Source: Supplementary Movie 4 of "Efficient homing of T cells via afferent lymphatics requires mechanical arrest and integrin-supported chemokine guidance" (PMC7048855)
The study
The authors inject activated CD4 T cells directly into the afferent lymph vessel of the mouse popliteal (behind-the-knee) lymph node and image how the cells behave in the subcapsular sinus (SCS), the lymph-filled space under the capsule, and in the tissue beneath it.

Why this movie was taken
It follows individual cells near the SCS floor. OTII T cells (T cell receptor specific for ovalbumin), activated in vivo and expressing GFP, are green. The recipient is a Prox1-mOrange2 reporter mouse; red marks SCS lymphatic endothelial cells. Blue is second harmonic generation (SHG) from the collagen-rich capsule. Thin green lines are software tracks of selected cells. Single panel, two-photon time-lapse; the movie description says in vivo, the figure legend says ex vivo, so this is unsure. The printed clock runs from 0:00:00 to 0:30:46 (h:min:s); frame interval not stated. Scale bar 30 µm.

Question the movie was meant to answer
How do the transferred T cells move relative to the sinus lining and capsule, and where do the tracked cells go?

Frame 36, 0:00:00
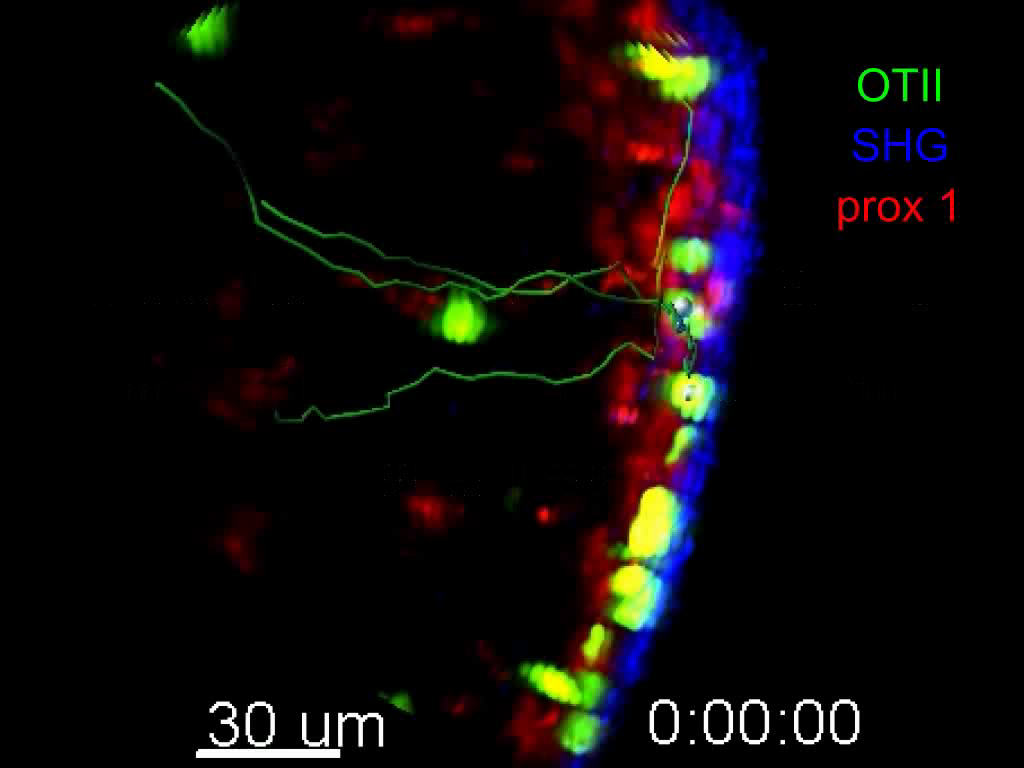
The popliteal lymph node is filmed at its edge, where afferent lymph enters the subcapsular sinus, a narrow space between the collagen capsule (SHG) and a floor of lymphatic endothelial cells (Prox1 reporter). In other work, this floor has been shown to filter lymph, allowing small molecules into conduits while holding back large particles, yet migrating dendritic cells and T cells can cross it. Naive T cells mostly enter nodes from blood through high endothelial venules, whereas activated or memory T cells leaving tissues can arrive in lymph. Injecting activated OTII cells into the afferent vessel imitates that second route and asks whether they stay in the sinus, crawl along it or cross the floor.

At time zero, most GFP-positive T cells sit almost in single file just inside the capsule, beside the Prox1-positive lining. The brightest cells also register in the Prox1 channel even deep in the tissue, so overlap with that signal does not by itself place a cell in the floor. Many are rounded and some elongated; one frame cannot show whether they are adherent, crawling or carried by lymph. A few cells already lie deeper, one about 50 µm from the capsule, so some have probably crossed before filming began. The marked cells start within the sinus layer. Their tracks, drawn ahead of time, preview paths both along the sinus and into the parenchyma, which later frames must confirm.

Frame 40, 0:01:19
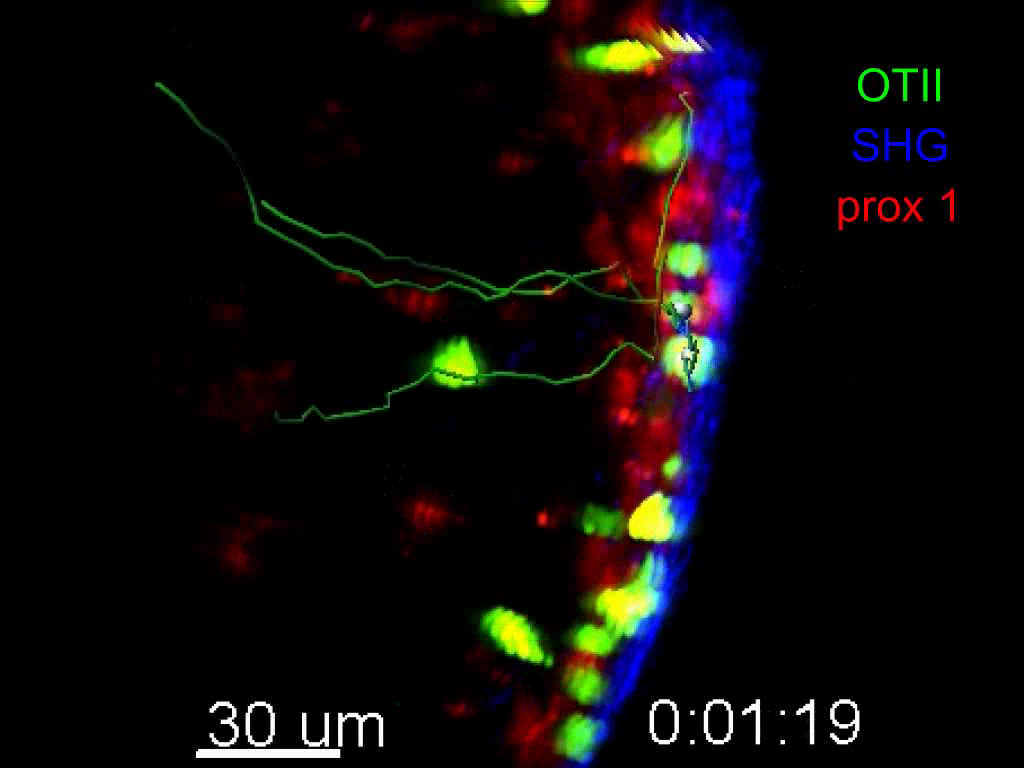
The activated T cells are migrating individually, and some are now leaving the sinus lining for the tissue beneath. Near the lower end of the sinus, a cell that began against the Prox1-positive floor pulls clear of it, moving about 13 µm in 79 s (roughly 10 µm/min). Its narrow end points back toward the sinus, like the trailing uropod of a crawling T cell. A dimmer cell also emerges on the parenchymal side of the lining, though movement in depth could contribute.

Within the sinus, an upper unmarked cell advances about 15 µm along the lining while the lower marked cell moves about 7 µm the opposite way, slowing as it nears its almost stationary marked neighbour. Opposing paths beside stalled cells argue against simple carriage by lymph and favour active crawling, probably driven by actin. This need not depend on integrins: in a companion movie of the study, T cells lacking four integrin chains still walk in the sinus. Neither marked cell has yet entered the parenchyma. The deep cell that shifts about 9 µm roughly parallel to the capsule is unmarked, despite now overlapping a drawn track.

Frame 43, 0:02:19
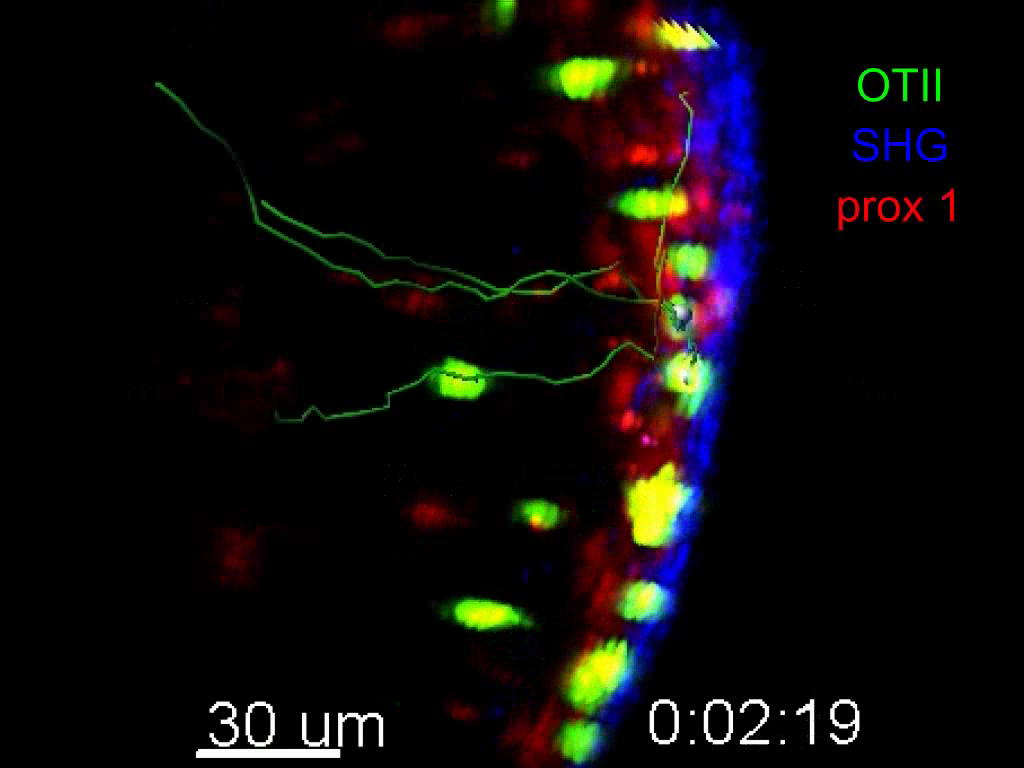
The activated T cells continue to split between two behaviours, crawling along the sinus and moving into the tissue. The dim cell beside the floor is now clearly inside the parenchyma: it shifts steadily about 12 µm inward in 60 s, so its departure is no longer plausibly just movement in depth. The brighter cell below it turns its long axis away from the sinus and advances about 7 µm with a tapered trailing end, probably by continued actin-driven crawling.

Within the sinus, an upper unmarked cell travels about 12 µm along the lining, then slows and stretches across the Prox1 layer. This may be the start of crossing or simply a turn; no gap in the endothelium is resolved. Near the lower end, cells slide past one another.

The lower marked cell reverses, backing about 4 µm away from its still nearly stationary neighbour, while a dimmer cell begins to show at its far end and makes it look longer than it is. Such stalling and reversal fit local searching better than steady carriage by lymph. Both marked cells remain in the sinus.

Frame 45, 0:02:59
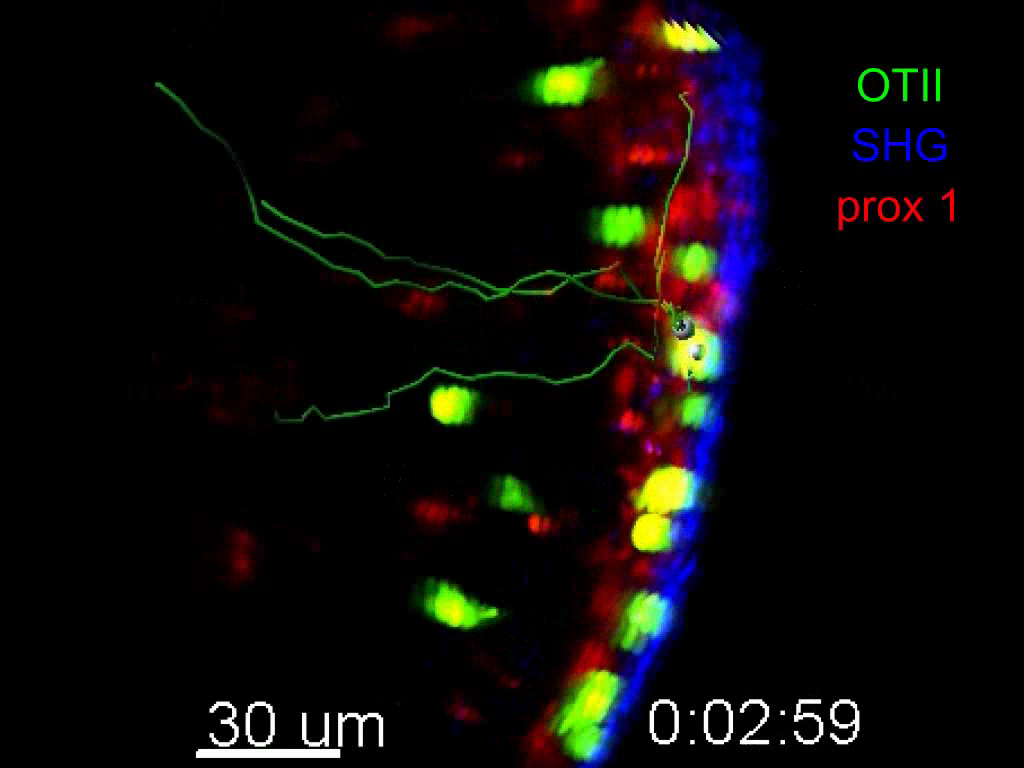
An activated T cell now appears to finish crossing the sinus floor. The upper unmarked cell that had stretched over the Prox1-positive layer draws its capsule-side end inward, moves about 8 µm in 40 s and shortens onto the parenchymal edge, so its earlier shape was probably the start of transmigration and not just a turn. Squeezing through and then pulling in the rear would explain this, though the opening itself is unresolved.

Cells already inside keep moving inward: the dim one advances about 7 µm, leaving a Prox1-positive spot behind, and the bright one below it about 6 µm, its uropod-like tail still facing the sinus.

The lower marked cell reverses again, closing on its neighbour until the two overlap within the sinus, which supports local searching over carriage by lymph. A bright sinus mass resolves into two rounded cells, more likely neighbours shifting apart than a division.

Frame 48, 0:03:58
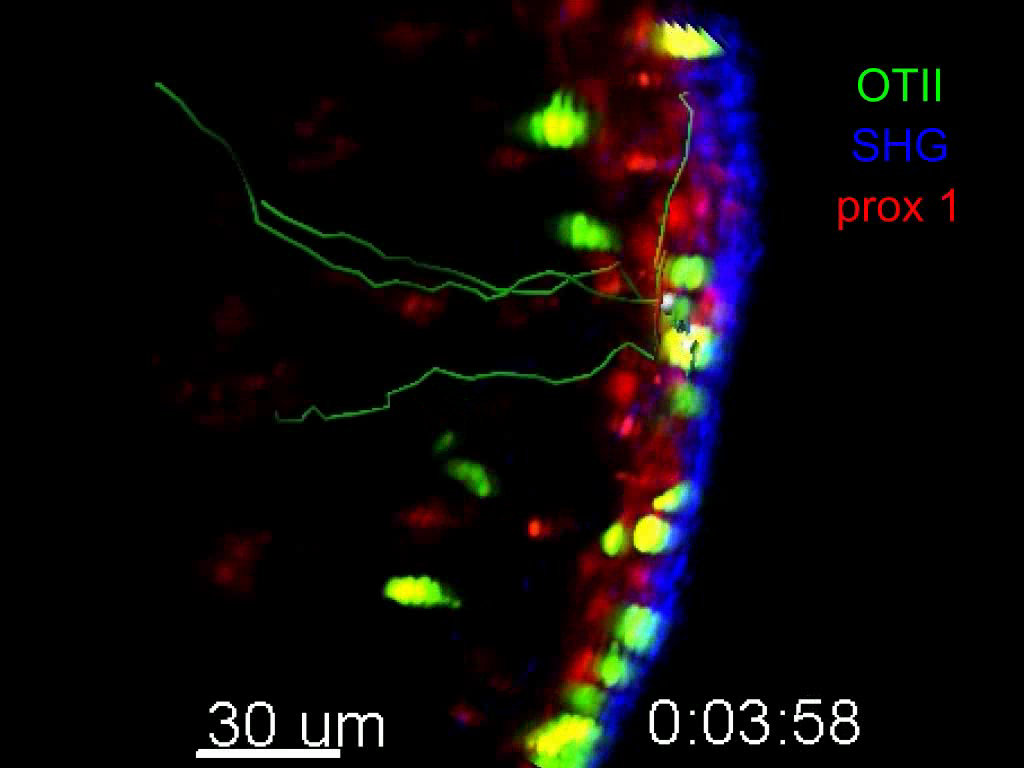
The upper T cell has completed its crossing. It pulls about 8 µm clear of the Prox1-positive floor in 59 s, stretched along its inward path, so it resumes crawling almost as soon as its rear is free.

A second crossing may be under way mid-sinus. The upper cell of the bright pair first pushes a small bud to the parenchymal side, then its capsule-side body shrinks abruptly in the last 20 s as a larger GFP-positive lobe appears on the floor's inner side. This fits a cell pouring its contents through a narrow gap, but the lobe lies about 9 µm from the bud and could belong to another cell emerging from a different depth.

The two inward-moving parenchymal cells sustain about 9 µm/min, while the deeper one fades and shrinks, probably leaving the imaged depth. The bright marked cell barely moves. Its dimmer marked partner, hidden against it for about a minute, comes back into view as it slides roughly 7 µm along the sinus to the inner edge of the lining. Both remain in the sinus, but the dimmer one is now placed where it could try the floor.

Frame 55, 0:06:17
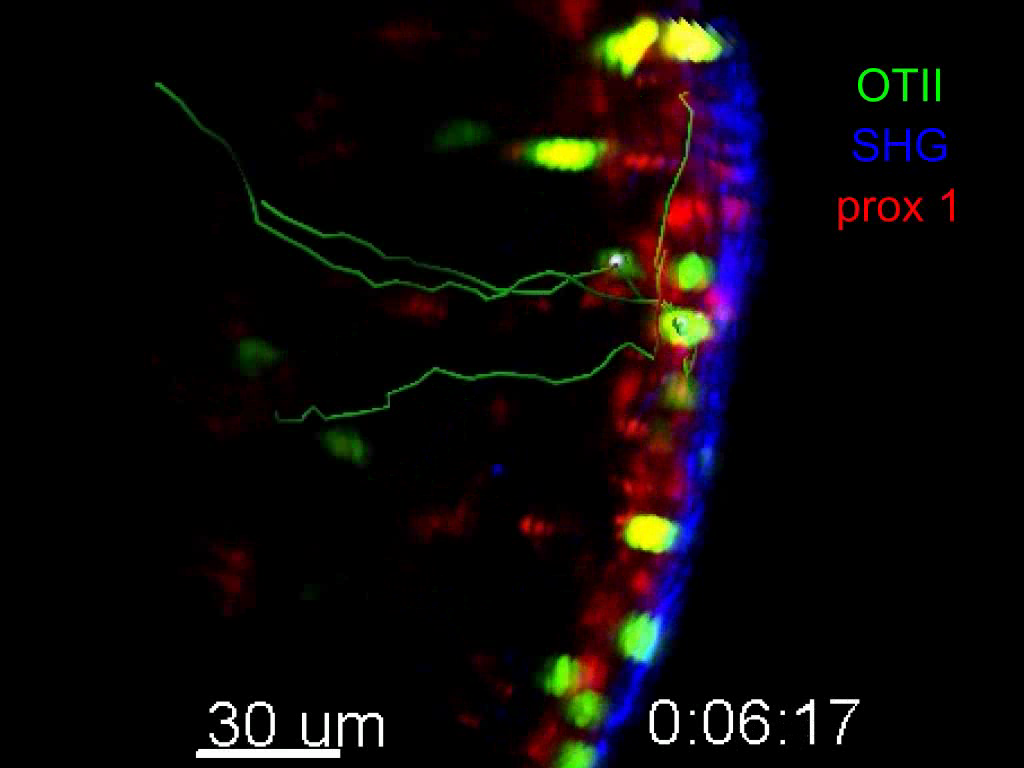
The first tracked T cell has now left the sinus, confirming the inward route its track predicted. Between 0:04:38 and 0:04:58 a dim GFP-positive process appears on the parenchymal side of the Prox1-positive floor, and by 0:05:37 the marked cell lies there, about 13 µm from its sinus position. It then advances only 4–5 µm in 40 s. This fits minutes of local searching followed by rapid passage, probably through a narrow opening that remains unresolved. Its bright marked partner stays behind, so proximity to a crossing cell does not ensure exit.

Near the lower end, another unmarked cell shifts about 10 µm to the floor's inner side, a likely crossing. The mid-sinus lobe creeps inward and fades within a minute, while the shrunken body it seemed to come from slips about 10 µm along the capsule the other way and also fades. Two parts that separate like this are more likely two cells changing depth than one cell squeezing through, which weakens my earlier suggestion of transmigration there. The round cell beside them stays put.

Inside, one cell sustains roughly 12 µm/min; the bright lower one shrinks and vanishes, probably leaving the imaged depth.

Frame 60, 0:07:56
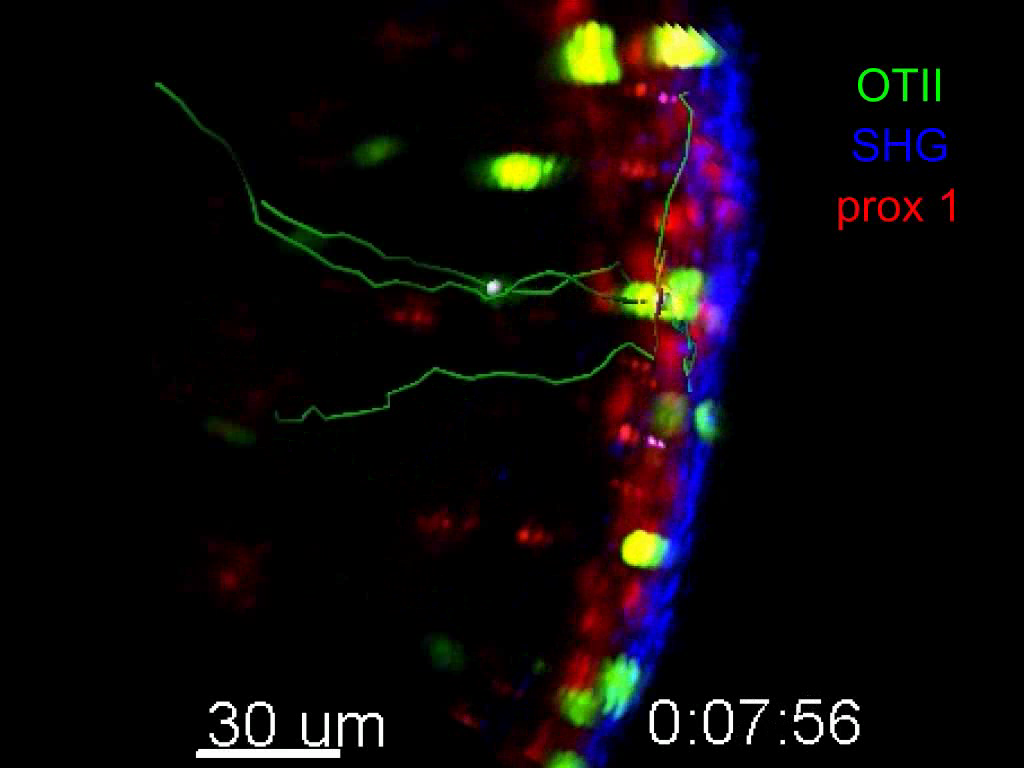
The bright marked T cell now begins crossing the sinus floor, so my earlier point that it stayed behind held only for about two minutes. It barely moves until 0:07:17, slides up against its unmarked neighbour by 0:07:37, and within 20 s a lobe about 8 µm beyond its previous edge emerges on the parenchymal side of the Prox1-positive layer. Much of the GFP signal there remains sinus-side, so passage is incomplete, and the neighbour's overlap blurs which cell owns it. The lobe lies where the first tracked cell's path left the sinus, suggesting a shared exit: possibly a weak spot or an opening left by the first cell. In other work, dendritic cells crossing the floor ease T cell entry.

The first tracked cell, slow for 20 s after exit, then accelerates, covering about 26 µm overall at roughly 16 µm/min. Once free, it probably crawls through less restrictive tissue. Another bright cell at the top shifts about 8 µm inward, while the mid-sinus round cell stays put.

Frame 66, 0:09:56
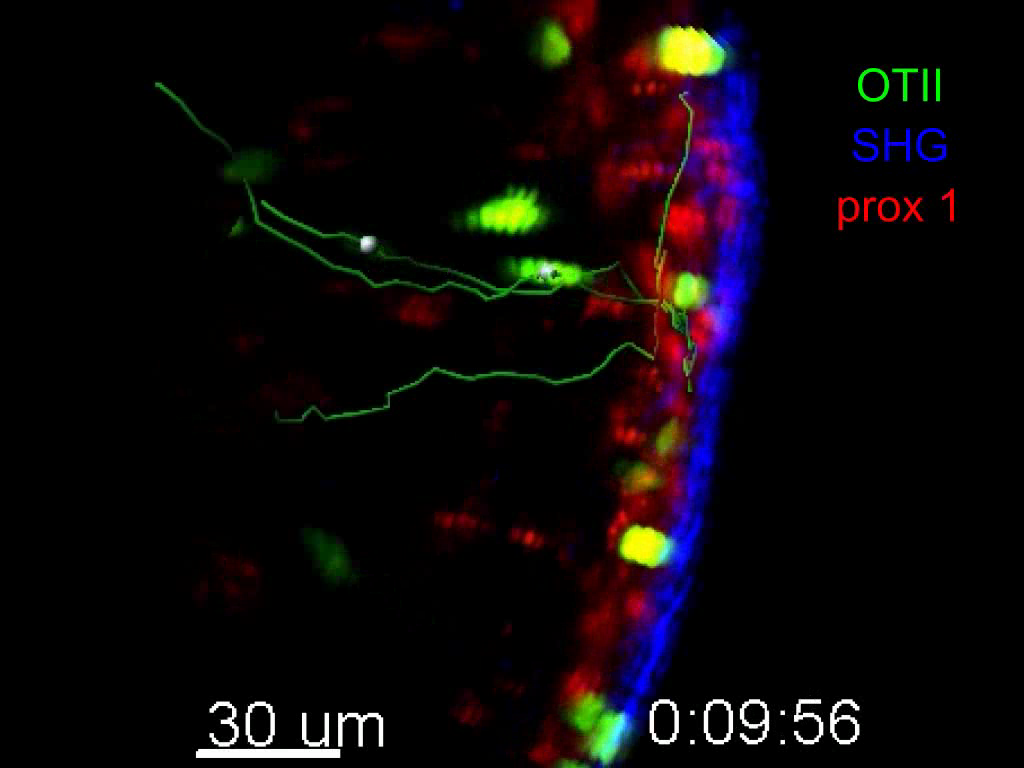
The bright marked T cell completes its crossing of the sinus floor and starts to migrate through the parenchyma. Its rear separates from the sinus-side neighbour by about 0:08:36, which settles the earlier doubt that the lobe belonged to the marked cell. It then clears the Prox1-positive layer, stretches along its path and covers about 21 µm in 120 s. The neighbour stays round beside the exit, so an opening used by two cells, if one exists, does not by itself draw others through; readiness to crawl probably differs between cells.

The second cell follows nearly the same corridor as the first, whose marker advances about 28 µm, although its GFP is now barely visible. In other work, T cells crawl along fibroblastic reticular networks; such a scaffold could guide both here but is unlabelled.

Other cells remain in the sinus: one moves about 9 µm off the capsule onto the lining, another travels about 15 µm along it, and the mid-sinus cell hardly moves.

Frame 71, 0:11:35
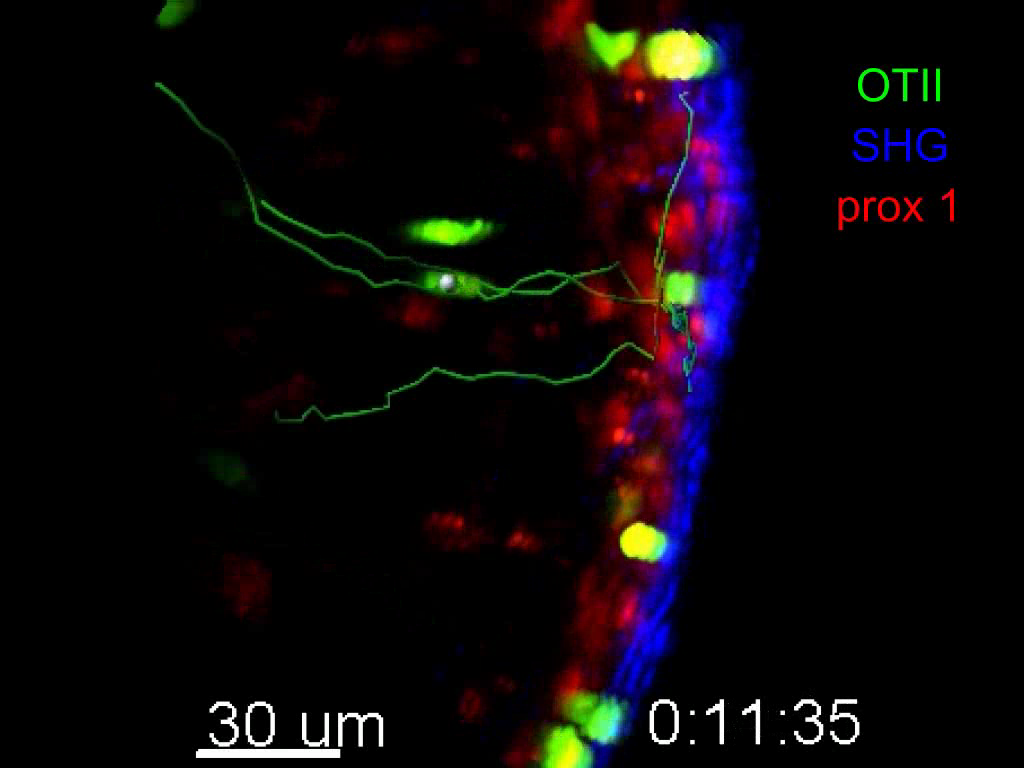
The second tracked T cell continues inward, but in a stop-and-turn manner. It rounds up and slows to about 9–13 µm/min between 0:10:15 and 0:11:15, then re-elongates and speeds up to about 18 µm/min, covering about 21 µm in 99 s. This fits a crawling cell rebuilding its front, perhaps at a branch in the unlabelled stromal scaffold.

An unmarked cell beside it travels a parallel inward path at only about 8 µm/min, so neighbours share direction but not speed. The first cell's marker advances about 24 µm to its track's end by 0:11:15, then disappears with no clear cell body beneath it. That probably means it left the imaged depth.

Movement beside the floor is not always inward: near the top, a cell at the inner edge of the Prox1-positive layer moves about 12 µm back toward the sinus and becomes notched beside a large stationary cell. Re-entry is not shown.

The round cell beside the exit and the mid-sinus cell still barely move, consistent with firm retention or a non-motile state.

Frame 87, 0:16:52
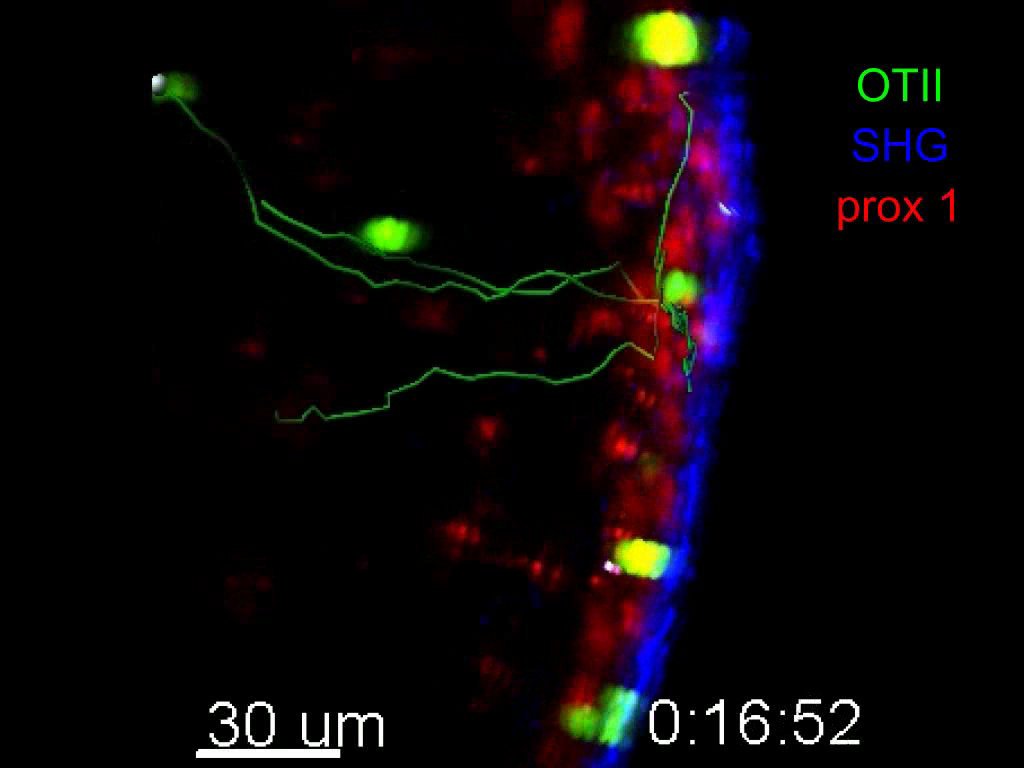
The second tracked T cell commits to deep migration and travels about 74 µm net in 317 s, ending roughly 100 µm inside the sinus floor. Its speed is steady at 12 µm/min at first, then mostly 15–18 µm/min, within the range reported for T cells crawling in nodes. It turns sharply where the first cell's track ended and continues beyond, so the tissue remains passable there. Their converging routes fit a shared stromal scaffold or chemokine cue, perhaps CCR7 ligands, though neither is labelled.

The unmarked neighbour advances about 13 µm and extends a bud forward by 0:13:14, then rounds up and practically stops after 0:14:14. Arrest may reflect contact with an unlabelled cell or a pause.

The upper cell that had headed back toward the sinus reverses, crawls about 14 µm inward by 0:15:13, then shrinks and vanishes, probably leaving the imaged depth. Its earlier retreat was therefore a detour, not re-entry.

The round cell beside the exit and the mid-sinus cell remain parked, so sinus retention persists while others disperse.

